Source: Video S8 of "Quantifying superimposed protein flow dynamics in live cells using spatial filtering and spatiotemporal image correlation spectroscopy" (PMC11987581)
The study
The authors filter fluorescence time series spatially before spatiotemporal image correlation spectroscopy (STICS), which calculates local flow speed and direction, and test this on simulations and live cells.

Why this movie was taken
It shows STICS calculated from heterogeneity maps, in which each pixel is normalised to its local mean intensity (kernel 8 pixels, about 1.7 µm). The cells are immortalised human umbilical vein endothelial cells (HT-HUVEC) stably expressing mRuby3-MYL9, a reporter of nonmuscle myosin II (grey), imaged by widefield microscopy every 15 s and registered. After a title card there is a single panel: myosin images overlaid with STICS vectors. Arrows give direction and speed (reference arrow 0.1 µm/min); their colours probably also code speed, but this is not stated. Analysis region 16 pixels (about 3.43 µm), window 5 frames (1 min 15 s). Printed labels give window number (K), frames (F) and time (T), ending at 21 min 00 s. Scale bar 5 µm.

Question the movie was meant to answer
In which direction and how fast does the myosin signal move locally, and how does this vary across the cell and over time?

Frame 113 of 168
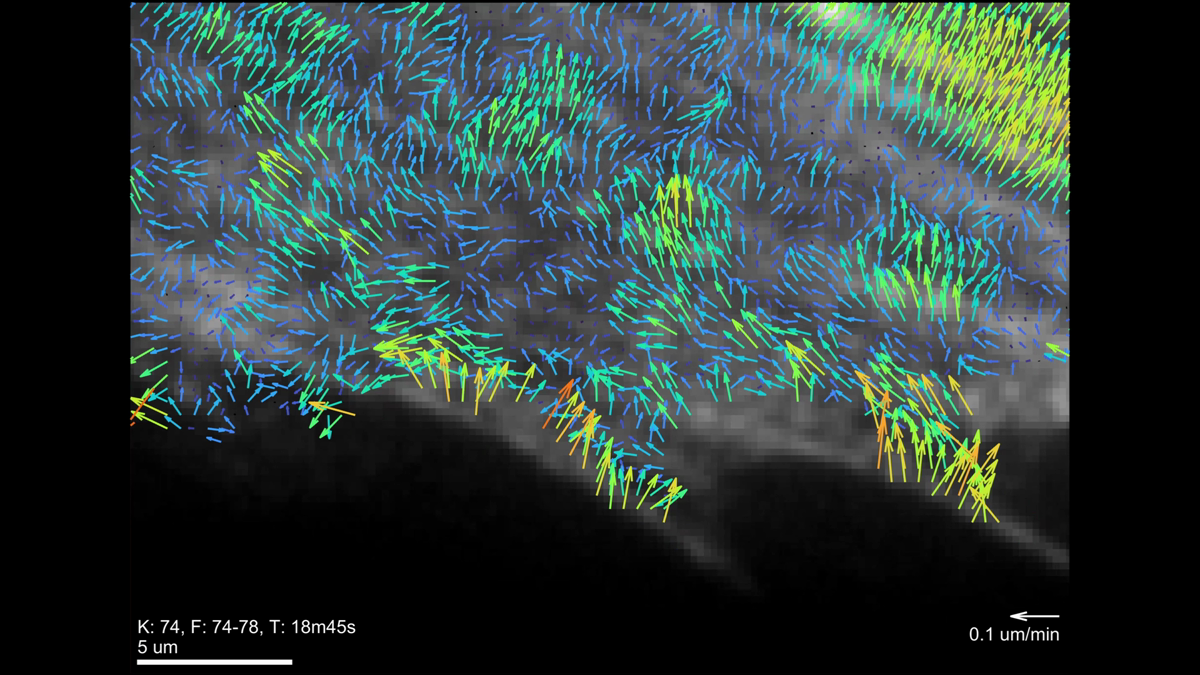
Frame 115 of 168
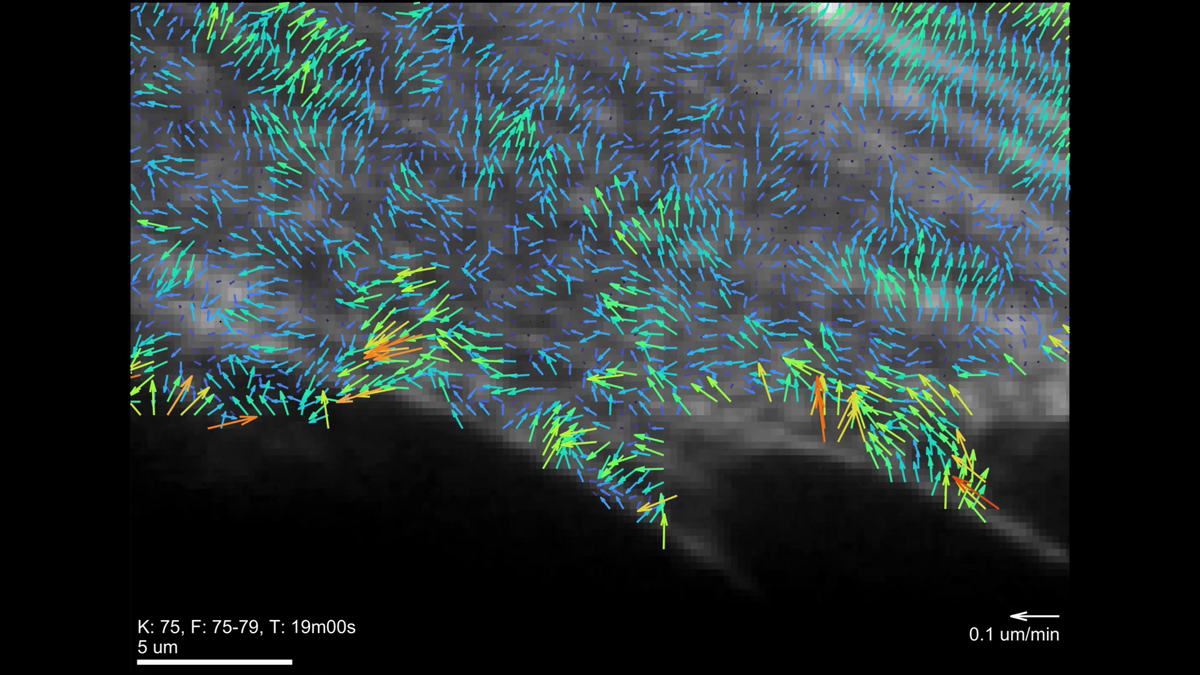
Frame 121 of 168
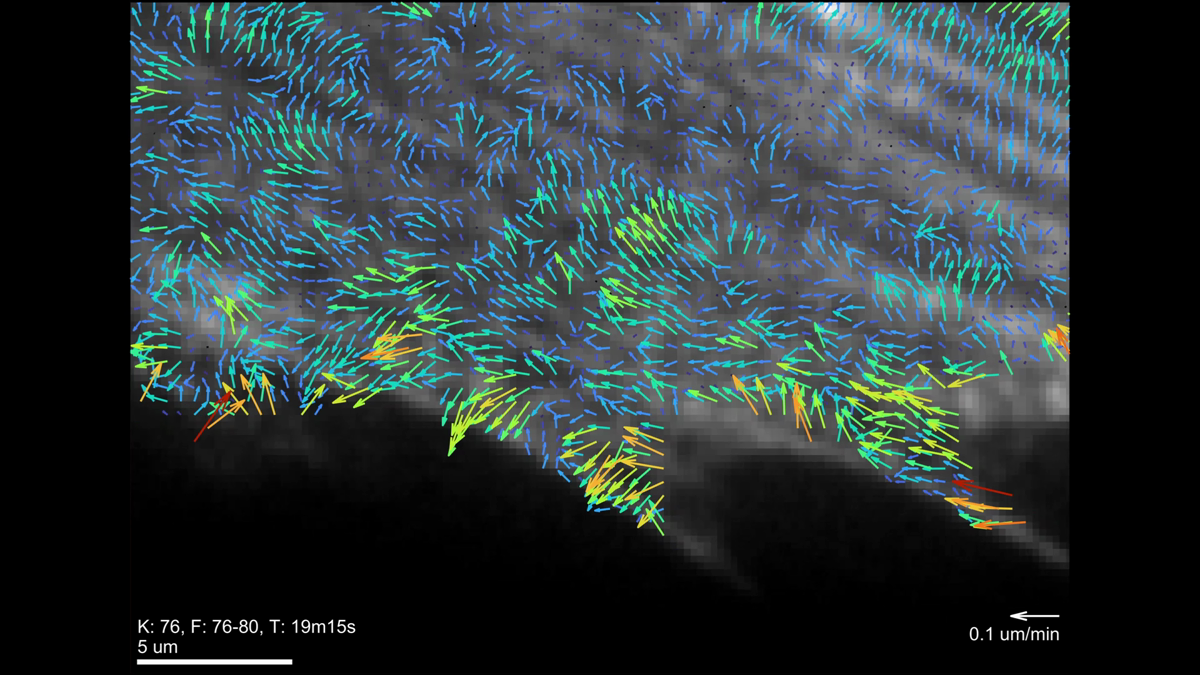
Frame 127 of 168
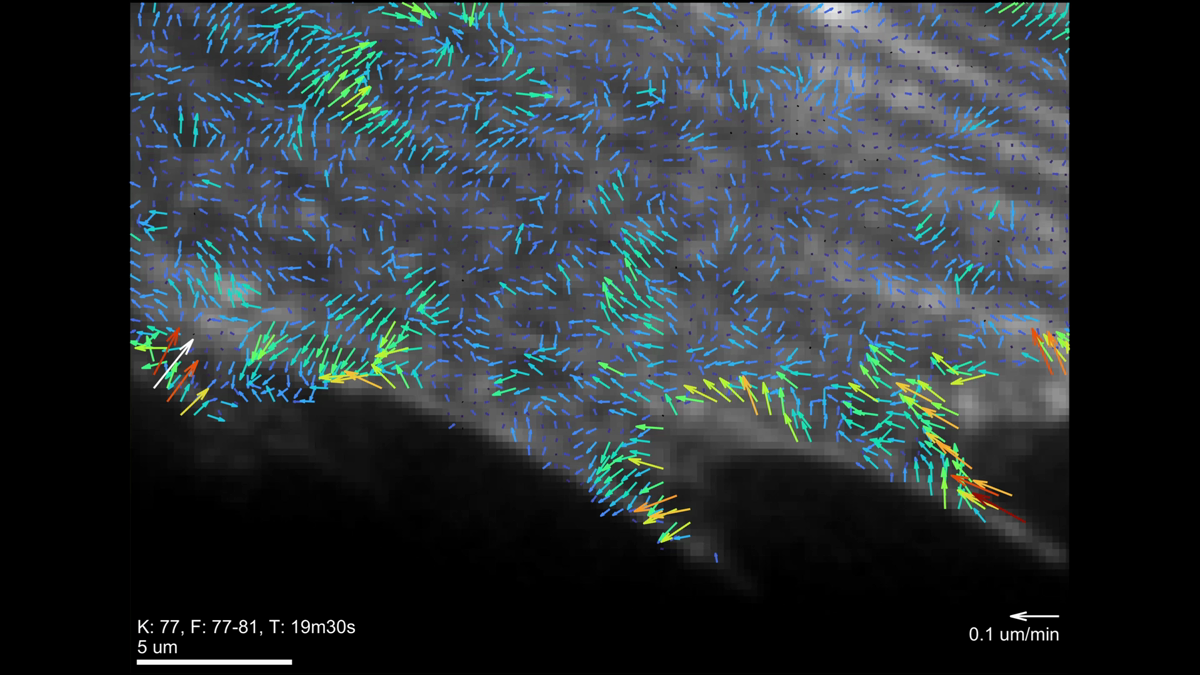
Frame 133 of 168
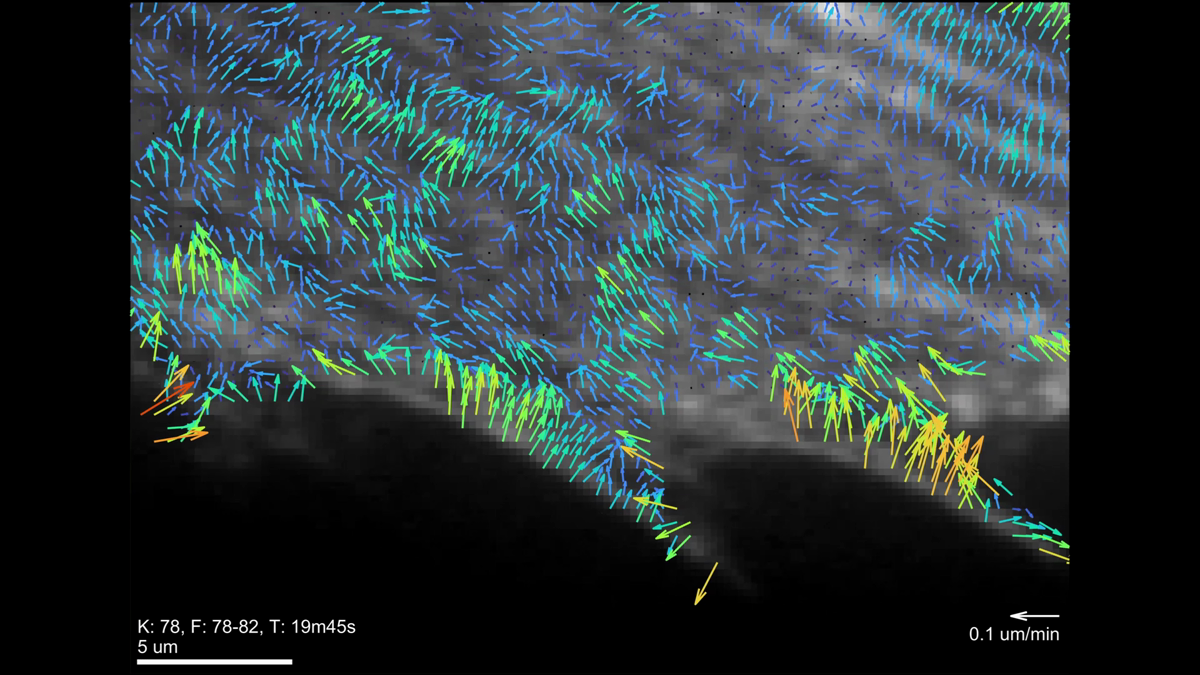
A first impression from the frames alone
Cortical flow behind the protrusion changes from sideways-outward to inward before the protrusion withdraws. Seen: from 18 min 45 s to 19 min 30 s a patch just behind the far margin moves sideways and partly outward while the faint protrusion reaches about 2 µm. By 19 min 45 s that patch is gone and a nearby patch moves inward. It recurs in every later window and is broad and fast by 21 min 00 s. The protrusion draws back clearly only from about 20 min 30 s, roughly 45 s after the inward patch appears. Known: in other cells, lamellipodia can be followed by myosin-dependent retraction. Inference: a local protrusion-retraction cycle in which the cortex switches its direction of pull first. The two patches lie a few µm apart, so this could be two events and not one reversal.

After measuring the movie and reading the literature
Cell bulge's faint rim draws back before inflow
In one endothelial cell (one event), the faintest outer rim of a small bulge had already begun to draw back when the myosin behind it was first seen moving inward, so the movie does not show that the inward flow comes first.

Two limits come first. This is one event in one cell, so a consistent lead cannot be tested. And there is no membrane or actin marker, so a faint myosin contour stands in for the edge.

The arrows do what the first reader described. A patch behind the margin points sideways and partly outward from 18:45 to 19:30; at 19:45 it is gone and a nearby patch points inward. I removed the arrows, rebuilt the images and measured motion with whole-field shift subtracted. Cortex under the bulge drifts outward at about 0.2 um/min at 18:45, stops by 19:30 and is slightly inward at 19:45. The inward patch is less solid than it looks. In one version of the pixels a single 15-s step supplies most of it; in the other, two steps do. Consecutive windows share four of five frames, so its recurrence is not independent evidence.

The proposed order is not supported. In the main movie the faint outer contour is furthest out by 19:15 in 49 of 50 strip-level pairs, and all 10 strips have drawn back by 19:45 at each faint level, after drift correction. The median withdrawal by then is only 0.18-0.28 um, about one pixel, and most of the withdrawal follows. Brighter contours disagree: at levels 18-25 only 2-4 of 10 strips turn by 19:15, and those contours are still further out at 19:45. This explains the first reader's timing. I attribute it to myosin still accumulating in the inner bulge until 20:00, but that is inference; dimming of the outer lip could equally be redistribution. Lag correlations were unstable, and a 45-s lead is shorter than the 75-s window.

The fairest reading is an ordinary protrusion-retraction event in which rim withdrawal and loss of outward drift overlap within about a minute. Edge and cortex even jump inward in the same 15-s step near 20:00-20:15. Whole-field motion and an intensity wave that turns at the same corner probably strengthen the arrows.

The source paper covers these frames but not this question. Fig. 4, on a re-zeroed clock, shows vectors up to about K76, before the inward patch; the text calls the cells nonmigratory. The nearest paper opened, PMC11378911, used the same cell type and reporter: myosin is low at retraction onset and accumulates afterwards, while Rho rises earlier. The present event fits that. Only the drift direction behind one bulge is left as new, and it is unreplicated.

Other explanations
1. Cortex leads edge (first reader). For: bright contours (levels 18-25) mostly turn at K77 or later; outward drift fades from K75; inward patch first dips below zero at K75-77. Against: faint contours; 45-s lead is below the 75-s window; no stable lag (best r 0.67 with edge 45 s BEFORE flow; values no greater than about 0.33 at any lag; one positive-lag value of 0.46 at +30 s in a check is also against me). About 15%.
2. Edge and cortex move together. For: both jump inward at the step K79-80 (edge -0.85 um/min; patch -0.44). About 45%.
3. Two patches, not one reversal. For: the outward patch only fades to about zero. About 60% as a description.
4. Whole-field motion. For: left-cortex arrow speed follows the centre (r = 0.78); residual shift up to 0.34 um/min. Against: local change remains after subtraction, though small. Partial contributor, 60%.
5. Travelling intensity wave leaking into HM arrows. For: the wave at this corner is outward to K77 and inward by K79, where the paper expects HM flow to oppose it. Not separable. Contributor, 35%.
6. Display or illumination steps. s014 background steps at K77-79; main background constant. Under 10%.

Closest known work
PMC11378911 (opened passages): HT-HUVEC with the same mRuby3-MLC reporter. Edge-proximal myosin is low during protrusion and early retraction, rises from retraction onset and peaks minutes after Rho; its later correlation with Rho is strongest 5-8 um from the edge. Rho rises BEFORE onset and can spread from the interior to the edge. Same: myosin still accumulates in the bulge after the faint rim turns. Differs: intensity, not flow direction. Left as new: only the fading and reversal of myosin drift behind one bulge, unreplicated. Its early Rho rise leaves room for an upstream interior signal that this movie cannot see.
PMC8942371 and PMC2535565: abstracts only, not opened.

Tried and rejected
Arrow colour as a local speed trace (dominated by cell-wide changes). Half-maximum contours (shift as the bulge brightens). s014 contours at levels 4-8: unreliable, with peaks from K67 to K82 because of haze and background steps. Lag correlation: 11-16 points, unstable. Display timing: arrow speeds fit the centre frame best (r = 0.96; first 0.77, last 0.85), so windows and images are aligned to about one frame. Main-stack top-right reference unusable before K74 because dense arrows hide the pixels.

